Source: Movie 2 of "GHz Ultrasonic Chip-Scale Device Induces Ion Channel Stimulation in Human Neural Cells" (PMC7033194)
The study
The authors built a silicon chip with 70 µm aluminium nitride transducers that send 1.47 GHz ultrasound into cultured human SH-SY5Y neuroblastoma cells, treated with retinoic acid for 48 h to make them more neuron-like, and record calcium signals by fluorescence.

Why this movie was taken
It is a sample recording at the 2 V drive (0.05 W/cm²). Cells on a glass coverslip lie about 10 µm from the chip, in a thin layer of medium. They are loaded with Fluo-8 AM, a calcium dye that is brighter when calcium rises, shown in greyscale. Single panel: a small selected region with a few cells, raw and unprocessed, 10X objective. Labels mark prestimulus (about 20 s), during stimulus (continuous wave, 20 s by protocol) and poststimulus. Played at 8X speed; no clock or scale bar is visible in the frames supplied.

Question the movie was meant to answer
Does the fluorescence of these cells differ between the labelled periods, and if so, in which cells and when?

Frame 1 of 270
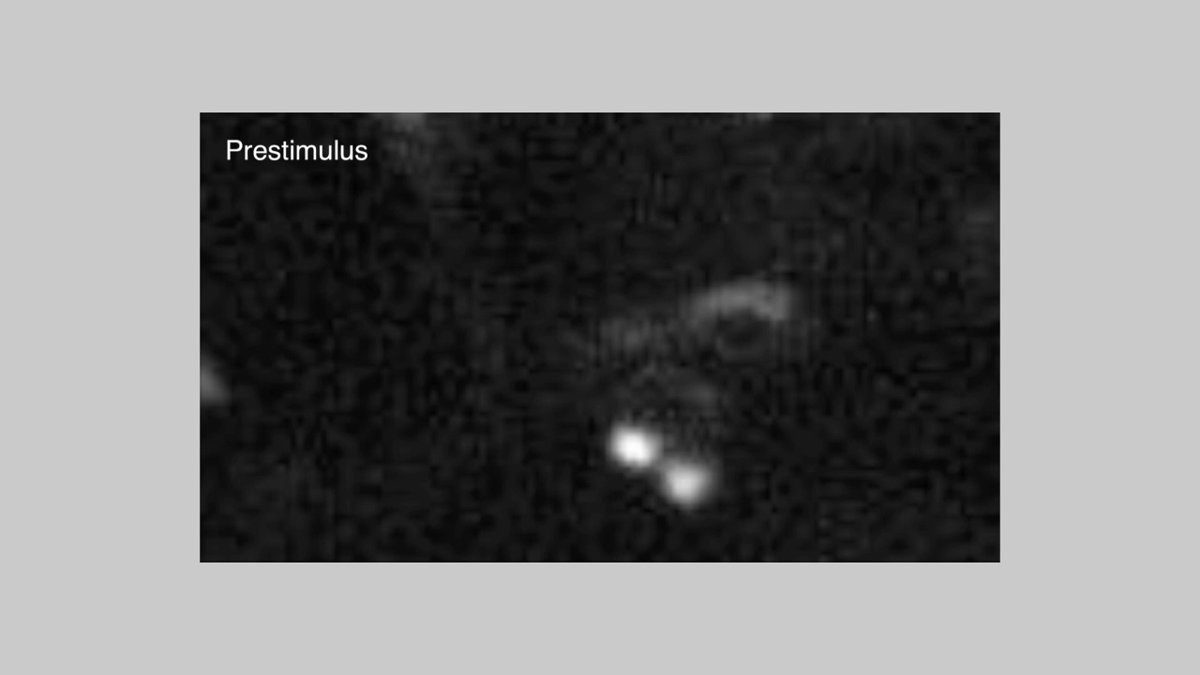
These SH-SY5Y neuroblastoma cells, pushed toward a neuron-like state by retinoic acid, normally hold resting cytosolic calcium near 100 nM, more than ten-thousand-fold below the medium. Plasma-membrane pumps and exchangers expel the ion, and SERCA packs it into the endoplasmic reticulum. This steep gradient means that briefly opening voltage-gated, mechanosensitive or store-release channels could raise cytosolic calcium within seconds, and Fluo-8, freed and trapped inside by esterases, would brighten. The experiment asks whether gigahertz ultrasound can trigger such a rise, possibly through membrane stress, streaming of the thin fluid layer or slight heating; a single dye signal cannot by itself separate these routes.

The cells are now at their unstimulated baseline, and they differ strongly. Two compact, touching cells, perhaps rounded or recently divided, fluoresce intensely, while a neighbouring elongated, arched cell is much dimmer and fainter cells or processes lie around it and at the field's margins. The bright pair may have high resting calcium, but Fluo-8 is not ratiometric, so greater thickness, heavier dye loading or poor health would look the same. Only the brighter cell of the pair reaches the top of the display range, so it could hide a further rise; its partner and the dim cells have room to report one. Each cell must therefore be compared with its own baseline.

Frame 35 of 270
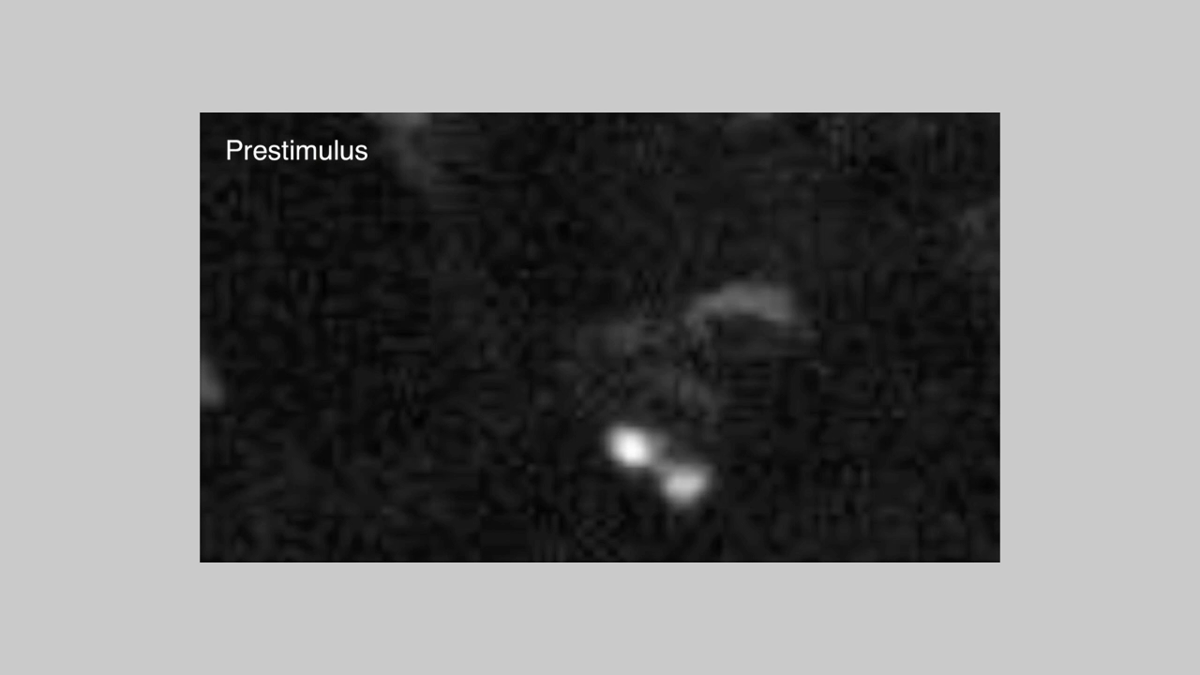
The cells show no calcium transient in this part of the prestimulus period, but the bright pair is already losing Fluo-8 signal. No cell flashes and no wave passes between neighbours. Above background, the less bright cell of the pair falls by about a tenth and its partner by about a twentieth; the partner's fall is underestimated because its centre is at the display ceiling. The arched cell dips by a few percent, and the faint band between the pair and the arched cell holds level.

A smooth, one-way loss in the brightest cells, before any ultrasound, is what dye bleaching or leakage would give, though a slow fall in their calcium or a focus drift would look similar. In the dimmer cells, the level signal suggests that calcium leaking in is matched by extrusion and SERCA uptake. Spontaneous transients are possible in cells of this kind, but none is visible here, although small or very brief ones could be lost in the noise. The baseline is therefore flat for the faint band and sloping for the pair, and a response must be judged against that slope.

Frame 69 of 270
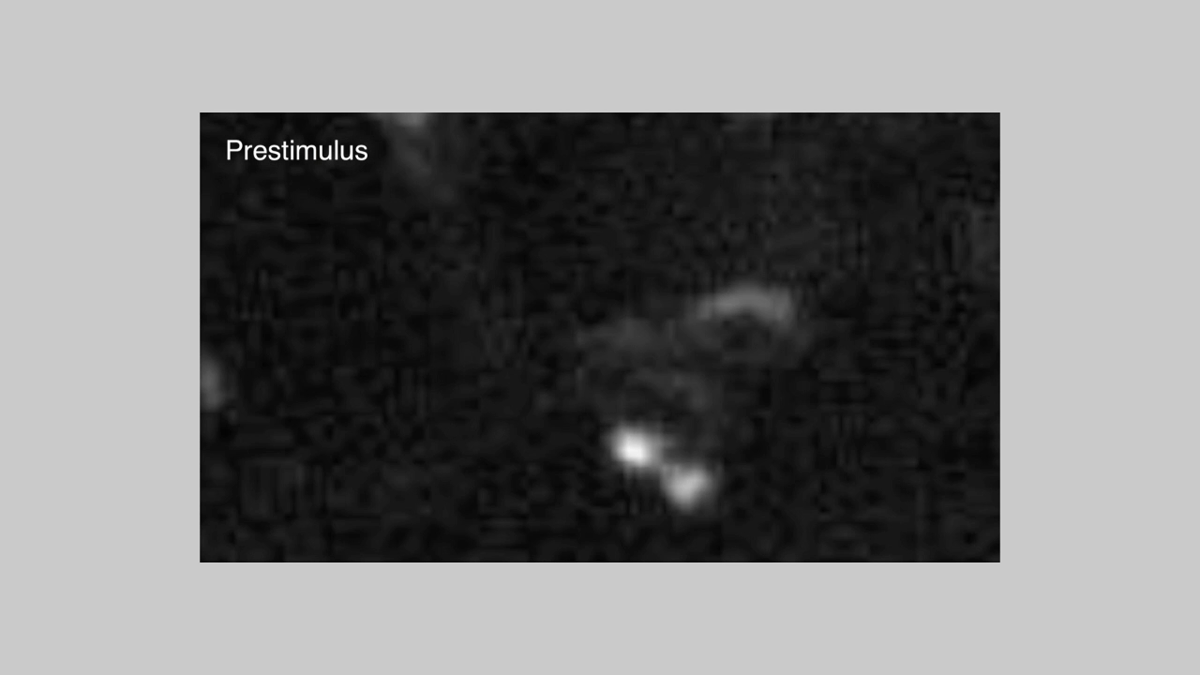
The cells are still free of calcium transients late in the prestimulus period, with no signal passing between the touching pair or on to the arched cell. The arched cell regains most of the small loss it showed earlier, and the faint band of cytoplasm between it and the pair stays level, so its changes in clarity are compression flicker and not calcium.

The pair keeps dimming, by about another 8% in the less bright cell and 5% in its partner. The loss since the start is now about 15% and 10%, steady and one-way, which supports bleaching or dye leakage over a passing fluctuation. The arched cell does not share it, so lamp drift is unlikely; the pair's heavier dye signal or poorer retention may explain the difference. The pair also looks slightly softer and displaced in the latest frame, probably from a small focus or stage shift. A response to ultrasound should therefore be a change within a cell that is sustained, larger than this wobble and, in the pair, a departure from the existing decline.

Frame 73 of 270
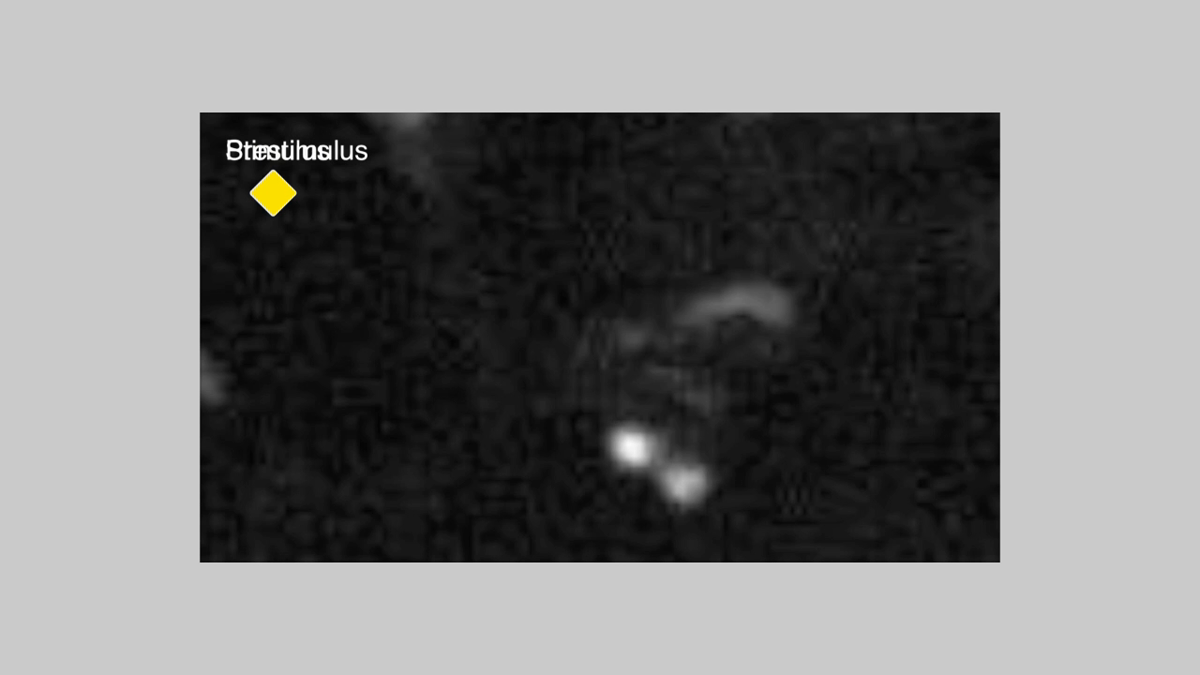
The cells have just entered the labelled stimulus period, and none has yet raised its calcium visibly. The compact pair and the arched cell keep their baseline Fluo-8 signal as the marker appears. The arched cell looks slightly smoother, but it did so before the marker too, so I read this as flicker.

This silence at onset says little about whether the cells respond. If about 20 s of baseline fills the first 72 frames, each frame spans roughly 0.3 s, and the overlapping labels leave the exact switch-on uncertain by about a frame. Pressure and streaming would probably reach the cells within milliseconds, but calcium must then enter or leave the stores faster than pumps and buffers remove it, which can take up to seconds to show. Heating would build more gradually and could itself dim the dye. What matters next is whether any cell climbs, and whether neighbours rise together or at different delays.

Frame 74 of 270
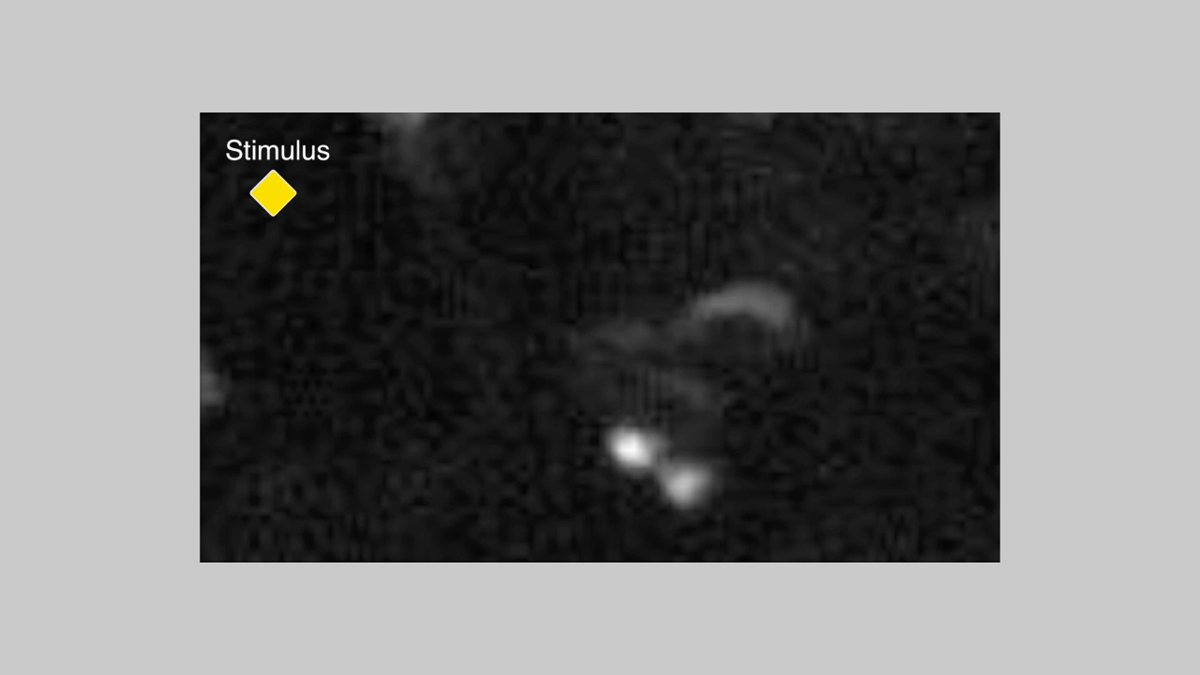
The cells still hold their baseline calcium one frame into the cleanly labelled stimulus. The touching pair and the arched cell keep their Fluo-8 brightness. The arched cell's outline and the faint cell at the upper margin look slightly different, but by no more than the frame-to-frame flicker seen before the stimulus.

Only about 0.3 s has passed on my earlier estimate, so this rules out only a large, near-instant calcium rise across these cells. A slower response, such as store release or gradual entry through a few channels, remains possible. The cells also stay in place and do not visibly deform or detach, so any streaming or radiation force has not moved them by an amount this coarse image can resolve. Smaller membrane strains, which could be enough to gate mechanosensitive channels, would not be visible here.

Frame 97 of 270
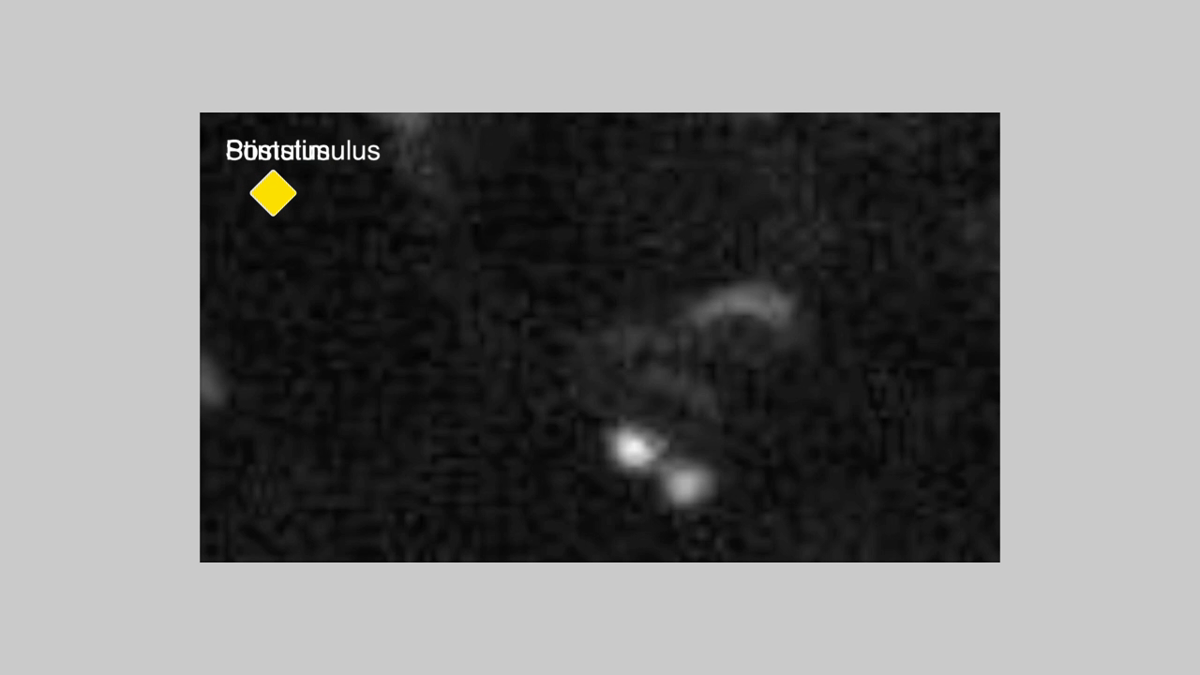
The cells pass through the whole labelled stimulus without a calcium transient. The arched cell matters most because it is far from the display ceiling, and it stays flat. The faint band between it and the pair averages perhaps 5 to 8% brighter than in late prestimulus. That is only just larger than its ordinary fluctuations, so it could be a very small calcium rise or a slight focus change. Any calcium entering these cells is therefore probably little enough for buffers and pumps to absorb, or the response is delayed.

The pair dims by a further 5 to 7%. This continues the decline that began well before the label, at a similar or slightly faster rate, so it needs no ultrasound or heating to explain it, and the flat arched cell argues against heating that dims the dye everywhere.

The stimulus label spans only about 24 frames. At my estimated 0.3 s per frame that is about 7 s, not the 20 s of the protocol, so either the labels or the frame timing do not match it. As the poststimulus label appears, a slow store release or store-operated entry could still emerge, and ultrasound may not actually have ended.

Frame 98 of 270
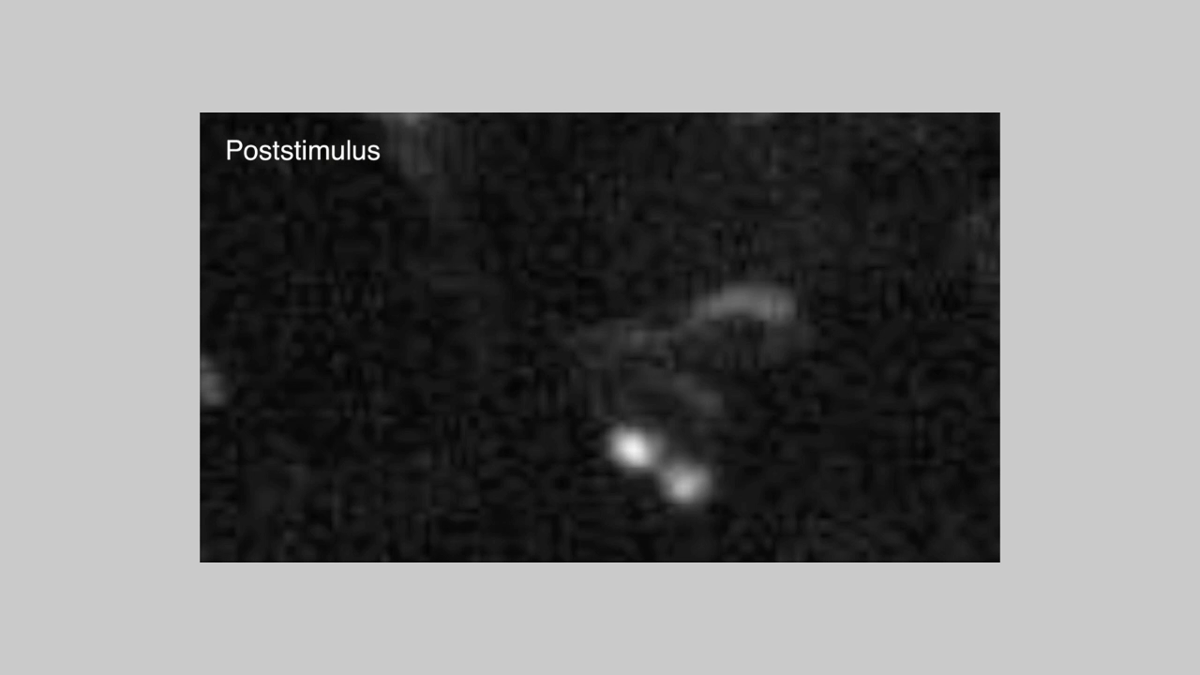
The cells enter the cleanly labelled poststimulus period still at baseline calcium, with no off-response in this single frame. The touching pair keeps its Fluo-8 signal. The arched cell looks smoother, and a faint extension from it toward the cytoplasm above the pair is easier to see, perhaps a thin process or the edge of a flat neighbour. Calcium could rise that fast, but the texture of the cell-free background changes in the same step, so this is more likely a compression refresh than calcium spreading along a process. It would count only if it persisted and grew.

One frame, about 0.3 s on my earlier estimate, is too short to judge recovery or a delayed response. If ultrasound has really stopped, membrane stress and streaming should fade quickly, whereas store release, store-operated entry or slowed extrusion could alter calcium over the following seconds. The arched cell remains the most useful one to follow.

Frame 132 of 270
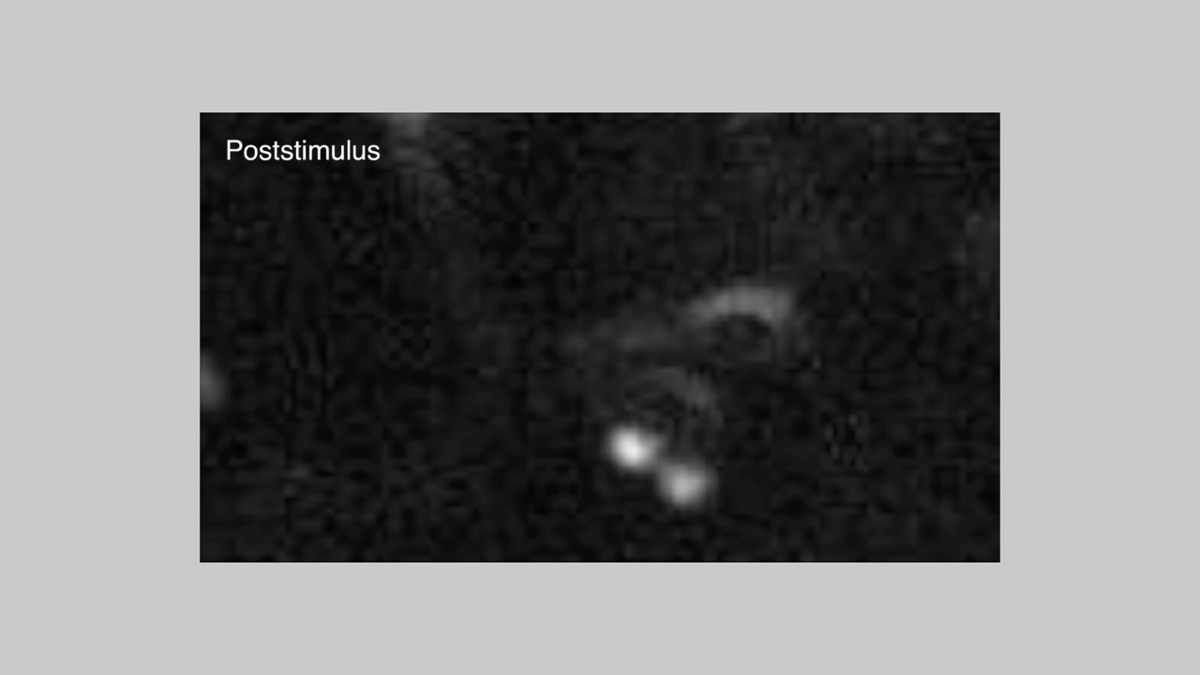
The cells show no delayed calcium transient through this stretch of the poststimulus period, roughly 10 s on my earlier estimate. The faint band between the pair and the arched cell sits about 10% above its prestimulus level, a small offset that neither grows nor decays here. Low-level calcium entry could do this, but so could a slight focus change. The arched cell holds its signal at first and then looks a touch dimmer, by about 5%, as the field also begins to shift slightly, so defocus fits as well as calcium removal. Its faint extension fades and reappears without brightening or lengthening, so it carries no spreading calcium signal.

The brighter cell of the pair keeps losing signal, by about 5%, while its partner nearly levels off, so neither shows a rise. A large store release or store-operated entry within these seconds is unlikely, though small or very local signals could still be missed. If the stimulus really lasted 20 s from its first label, ultrasound would have continued through this interval. The cells stay in place and lose dye signal only slowly, so there is no sign of detachment or gross membrane rupture.

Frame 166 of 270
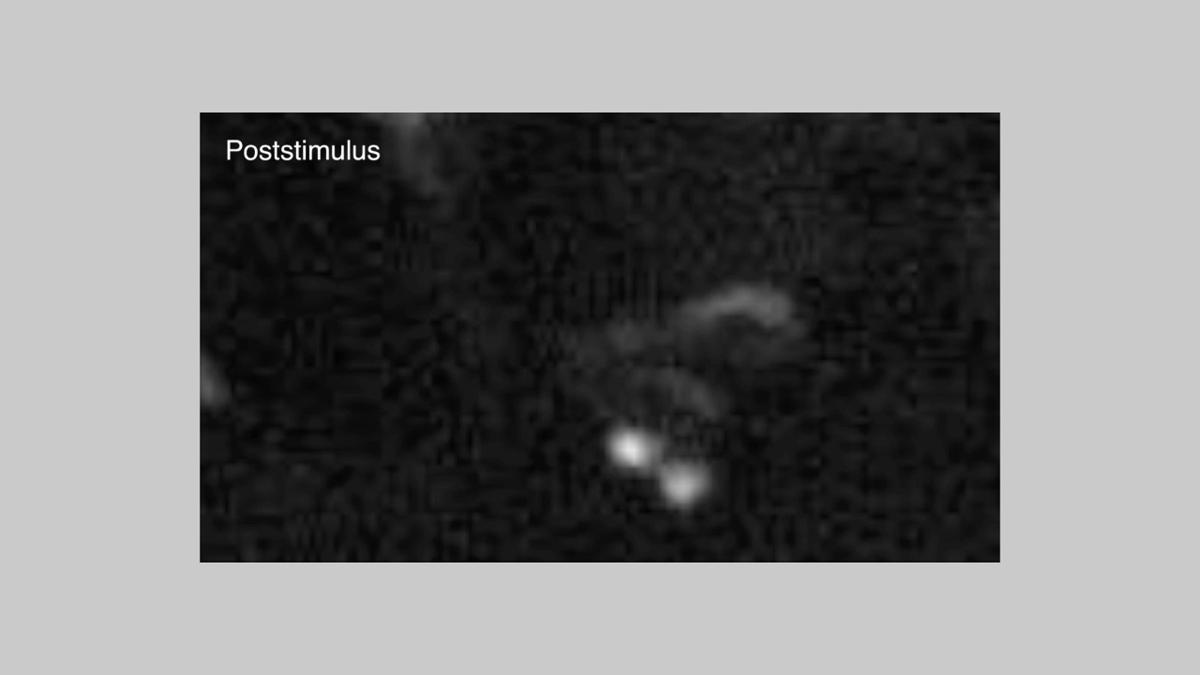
The cells show no late calcium transient and no signal passing between neighbours. The arched cell dims by about 7% through this interval, with a faint haze in its concave side. Because the same cell held level through prestimulus and the labelled stimulus, steady bleaching alone fits poorly. The field shifts slightly at the start of this interval, so a focus change is a likely cause, and calcium being pumped out or the cell flattening remain possible. The brighter cell of the pair loses a few more percent and its partner is nearly level, so the cells do not fade in step as they would if the lamp drifted. The faint band between the pair and the arched cell stays at its slightly raised level.

On my earlier timing, about 20 s of labelled poststimulus has now passed. Had the ultrasound really run 20 s from its first label, it would have ended around frame 145, within this interval, and no cell shows an off-response there. A large delayed store release or store-operated entry within these seconds is unlikely under either timing.

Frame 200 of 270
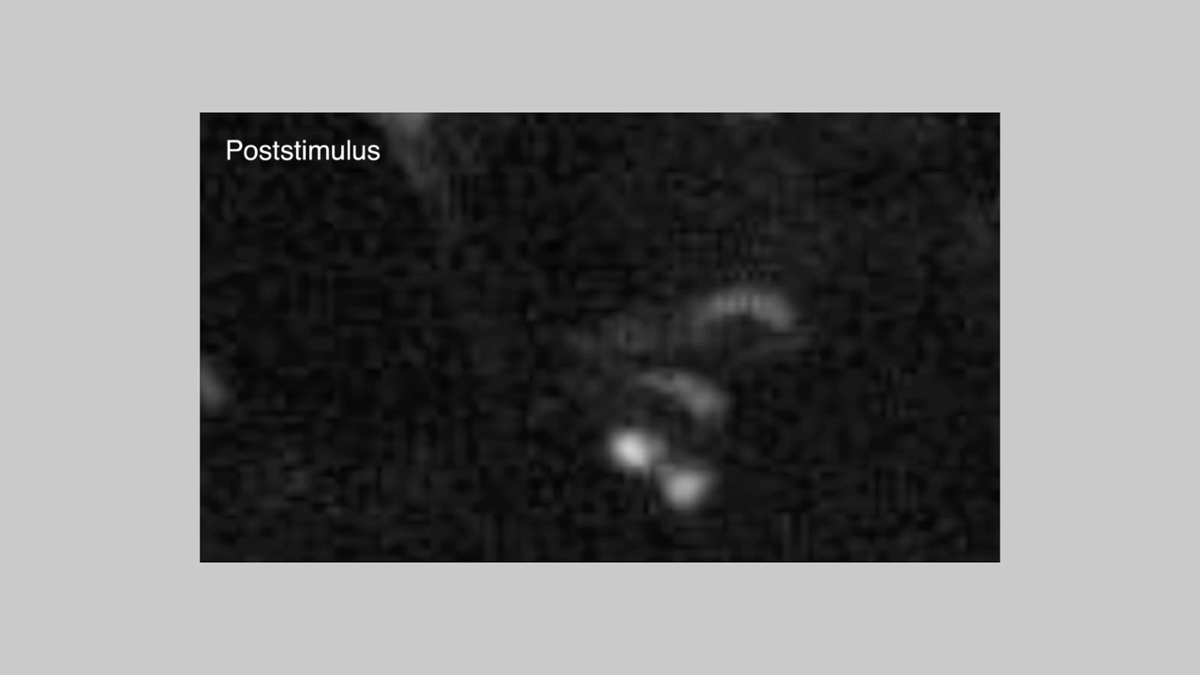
A thin, curved cell between the touching pair and the arched cell now raises its cytosolic calcium, the first large change here. Its Fluo-8 signal stays faint until about frame 183 and then climbs quickly, by frame 200 covering about two thirds of a doubling, roughly 5 s on my earlier timing. I had treated this band as faint cytoplasm, but it now looks like a separate cell or a thick process. The end nearer the less bright cell of the pair leads, and the end nearer the brighter one follows by about 1 s, so the signal seems to sweep along the cell, as calcium would if release or entry began at one end. The pair continues its slow dimming and the arched cell shows no matching rise, so a lamp change fits poorly; a local change in shape or focus is still possible.

A rise over several seconds could come from store release through IP3 receptors, sometimes followed by store-operated entry, but the dye cannot identify the source. It starts about 25 s after the poststimulus label, so it could be a delayed ultrasound response or a spontaneous transient. Whether it peaks and decays will help show that it is calcium.

